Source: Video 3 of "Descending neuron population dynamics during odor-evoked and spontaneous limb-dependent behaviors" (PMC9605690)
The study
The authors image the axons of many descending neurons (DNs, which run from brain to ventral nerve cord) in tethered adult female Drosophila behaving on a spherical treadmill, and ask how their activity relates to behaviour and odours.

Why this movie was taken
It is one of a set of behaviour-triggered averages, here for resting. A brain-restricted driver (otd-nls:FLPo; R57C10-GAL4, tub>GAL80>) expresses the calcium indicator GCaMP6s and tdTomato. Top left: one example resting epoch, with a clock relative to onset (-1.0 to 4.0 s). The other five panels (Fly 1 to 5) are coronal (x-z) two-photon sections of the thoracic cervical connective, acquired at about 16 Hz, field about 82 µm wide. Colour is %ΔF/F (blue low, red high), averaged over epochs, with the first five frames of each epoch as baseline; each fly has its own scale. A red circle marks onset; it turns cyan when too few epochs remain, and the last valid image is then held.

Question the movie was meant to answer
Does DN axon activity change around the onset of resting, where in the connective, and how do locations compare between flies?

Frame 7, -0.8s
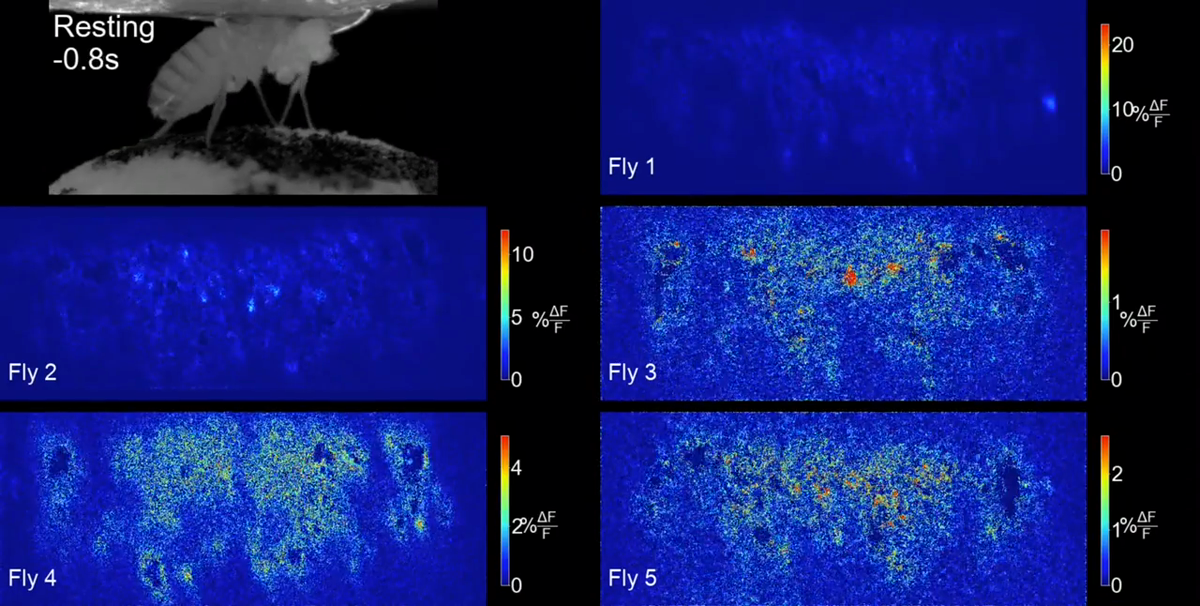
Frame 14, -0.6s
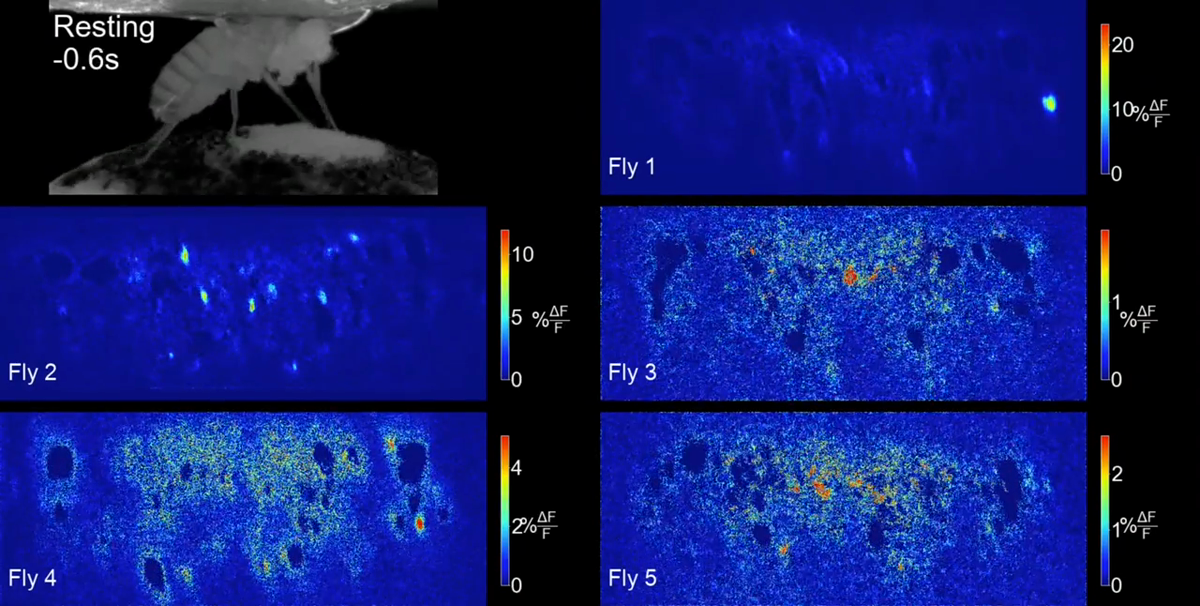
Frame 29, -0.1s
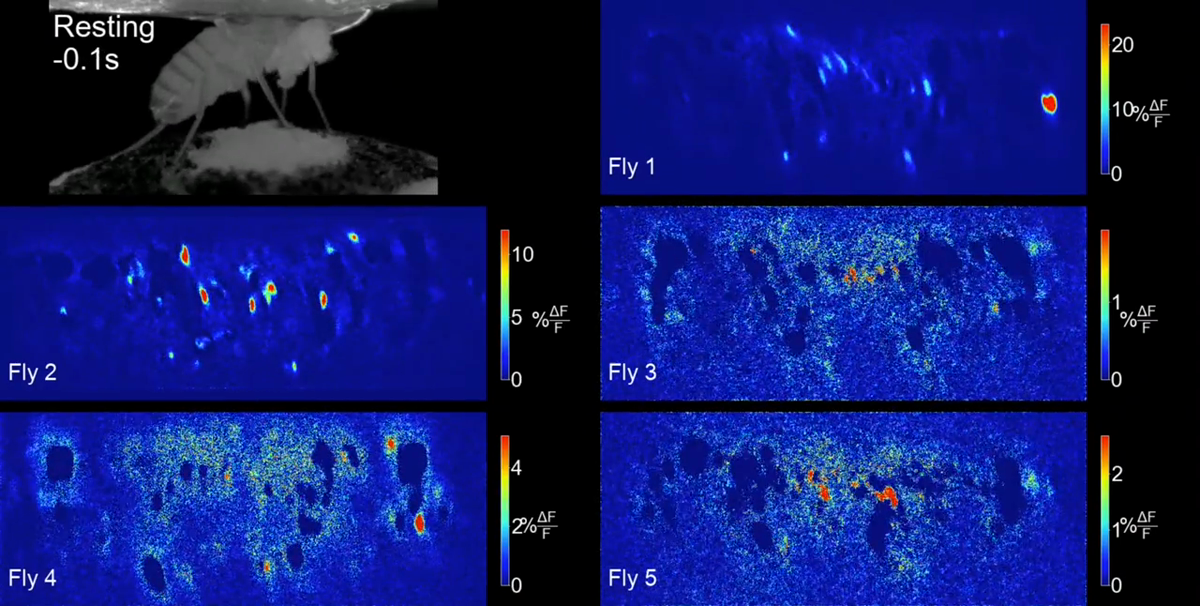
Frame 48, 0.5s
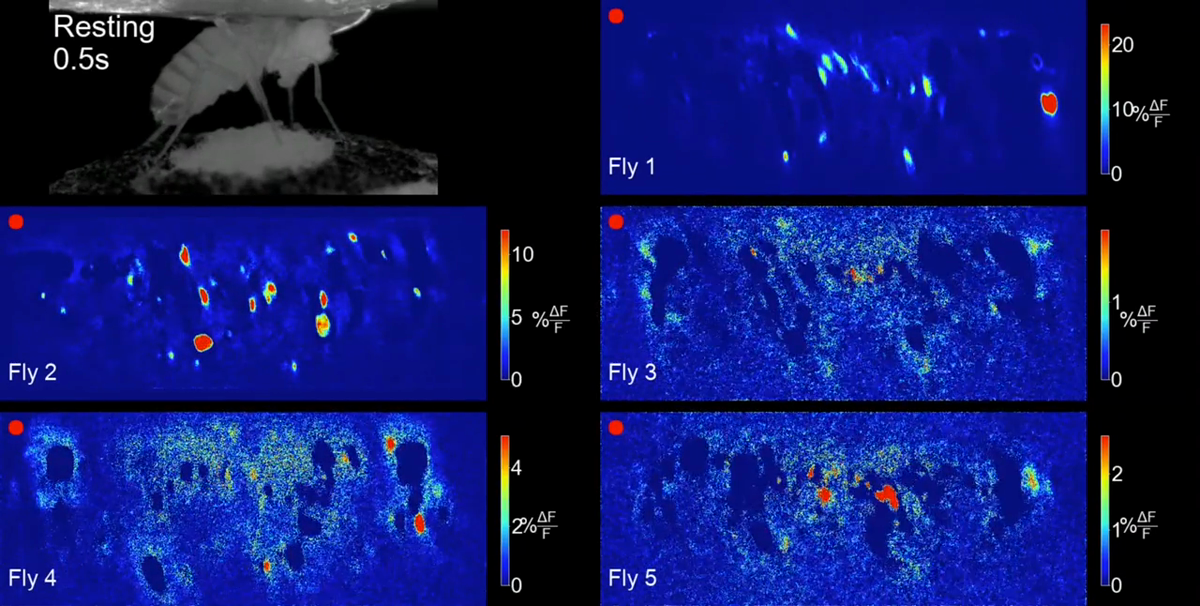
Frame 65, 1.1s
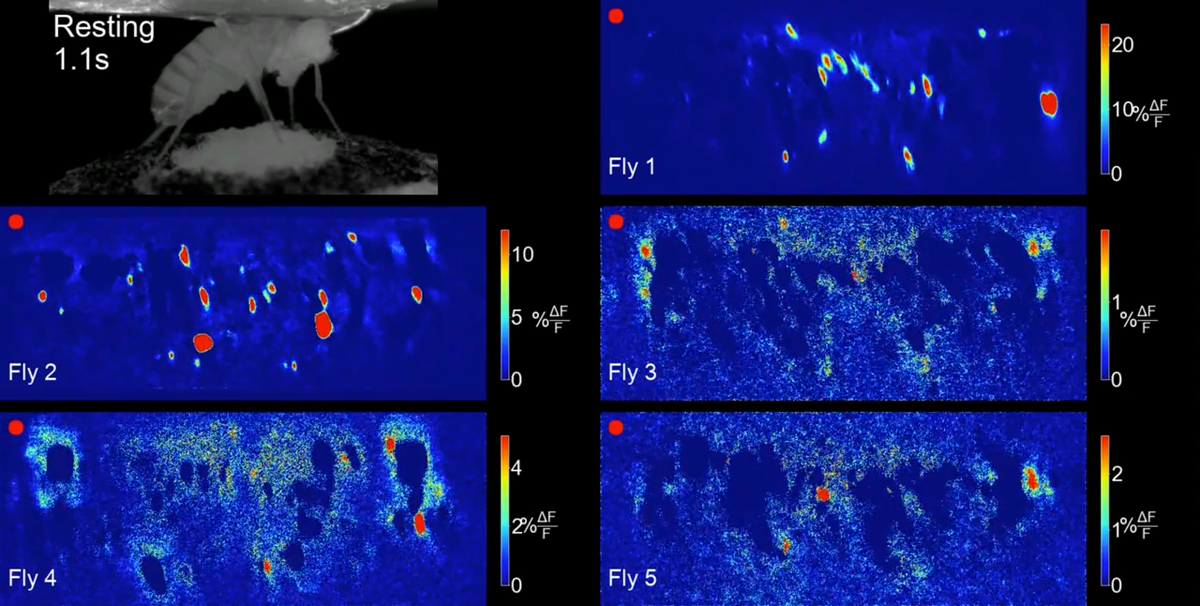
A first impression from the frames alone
A one-sided lateral axon rises before rest at a similar place in two flies and stays high. Seen: Fly 1's lateral-edge axon appears by about -0.8 s, tops its scale around onset and stays high to the end. Fly 4 has a compact lateral axon on the same image side at nearly the same dorsoventral level; it brightens by about -0.8 s and also persists. Neither has an equally bright opposite partner. The notes treated them separately and said no rising axon could be matched across flies. Inference: they could be the same descending neuron type, active with slowing or stopping. The shared one-sidedness could be real lateralisation, biased driver labelling, a tilted section, or a few unusual epochs. Fly 4's axon sits beside a darkening profile, so its identity and signal are less secure than Fly 1's.

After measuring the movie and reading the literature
One-sided resting-linked axons in two flies
In 2 of 5 flies, one axon near the right edge of the neck nerve brightens as the fly stops and stays bright, but the paper already plots both axons as rest-related and the movie cannot show that they are the same cell type.

The identity claim lacks its decisive tests: single-epoch traces, tdTomato registration and cell identification cannot be run on these averages. Registration, which could, did not decide.

When flies stop walking, many walking axons dim. In 2 of 5 flies, one right-lateral axon instead brightens. Fly 1's climbs from zero to the top of its scale before the labelled onset and stays there; Fly 4's does so on a scale only about 5% deep. Once bright, neither moves more than about a pixel, and neither has a comparable left partner. At least 50 epochs were required 1 s after onset, so a few odd epochs do not explain the early rise. Fly 4 is less secure: it adjoins a darkening walking profile, and its background rises early too.

The timing should not be read as anticipation. Baseline is the first five imaging frames, so a signal visible at -0.8 s was already ramping. Grooming axons also lead their label, and the classifier needs 0.5 s of stable state.

Neither axon rises in the walking average (0 of 2). Fly 1's site rises by about 25% in head grooming, suggesting release from walking, not a rest-only signal. That grooming spot is slightly lateral of the rest spot, and parts of the rest patch stay dark, so a neighbour is possible. Suppression in walking is inferred, since negatives are clipped.

Are they one type? Fly 1's axon maps about 3 um from Fly 4's, within a 4 um leave-one-out error, but a Fly 4 walking axon is closer, and a grooming axon nearly as close. Relative to the lateral grooming axon, one lies 6.4 um lateral, the other almost directly ventral. Lateral rest signal also appears elsewhere: right-lateral peaks in 5 of 5 flies, left-lateral in 3, and Fly 5 right-only at another level. Shared side and height are therefore weak evidence.

The paper contains most of this. Its text places rest-encoding neurons near the giant fibres and in the lateral extremities, with less consistent positions. Its maps colour both sites as rest-encoding, and the pooled map shows three right-lateral and no left-lateral rest neurons. Its PC figure gives the Fly 4 axon (ROI 63) a large loading in the direction of resting onset, but not Fly 1's site. Known halting neurons (PMC11446846) and rest-encoding ascending neurons (PMC10076225) are different cells. With under 100 of about 1100 neurons recorded per fly, missed partners are the simplest account of one-sidedness (inference). The sighting is confirmed but already in the paper; shared identity is untested.

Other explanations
1) Same DN type in both flies (2 of 5): about 20%. For: same image side, 10 px (1.7 um) apart in height; landmark fit puts Fly 1's axon 2.8-3.0 um from Fly 4's, within the leave-one-out error (median 3.6-4.0 um). Against: a Fly 4 WALKING axon at (443,102) is nearer (1.6-2.0 um); a grooming axon (3.5-4.3 um) and second rest spot (3.7-4.2 um) are about as near. From the right lateral grooming axon, Fly 1's lies 6.4 um lateral and 0.7 um ventral, Fly 4's 0.8 um lateral and 3.2 um ventral. Only one of the two has a large PC loading.
2) True left-right difference in the nervous system: about 5%. For: Fly 5 is right-only too (3 of 5 flies with some right-only spot). Against: different levels, bilateral signal in Flies 2 and 3, identity unknown.
3) Missed or unlabelled partner, or section tilt: about 60%, inferred from 75-95 ROIs per fly of about 1100 DNs; not measured.
4) One or two odd epochs: about 5%. Methods require at least 50 events 1 s after onset; later frames have fewer.
5) Motion or panel-wide artefact: about 5% in Fly 1, 20% in Fly 4 (background jump; adjacent walking profile). The averages are from raw recordings by Methods, so the denoiser is not the stated cause of the early rise.
6) Early rise reflects a late or imprecise label: about 60%, untested. Classifier filter needs 50 frames (0.5 s at 100 fps); grooming axons lead similarly.

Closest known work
Nearest is the source, PMC9605690 (opened): same axons plotted as rest-encoding. It makes no cross-fly match and calls locations inconsistent. Left as new: only the comment that Fly 1's site also rises in grooming, and a registration that cannot decide identity.
PMC11446846 (opened, passages): halting neurons Foxglove, Bluebell and Brake. Same theme of stopping; found by activation, Brake are ascending, Foxglove and Bluebell are SEZ neurons that only stochastically descend to the anterior cord. The source driver lacks SEZ expression, so they are unlikely candidates (inference).
PMC10076225 (opened, passages): ascending neurons that encode resting, similar imaging and regression; ascending, not descending.
PMC12222017 and PMC10168698 (search results only, not opened): neck-axon connectome; serotonergic neurons inhibited during walk.

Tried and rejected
Mirror-site traces for partners: none found in 2 of 2. Drift: about 1 px or less once bright. Similarity and affine registration on six landmarks with leave-one-out control: known homologous axons are recovered only to about 4 um, so it cannot identify a single axon. Landmarks were read by hand from peaks; walking-profile centres are approximate. Lateral peak census across 5 flies: one-sided signal at the same place was not found in Flies 2, 3 or 5. Its peaks include edges of clipped and noisy panels, so it is a rough count. Signed single-epoch traces, tdTomato registration and last-leg-movement alignment are impossible with these files.

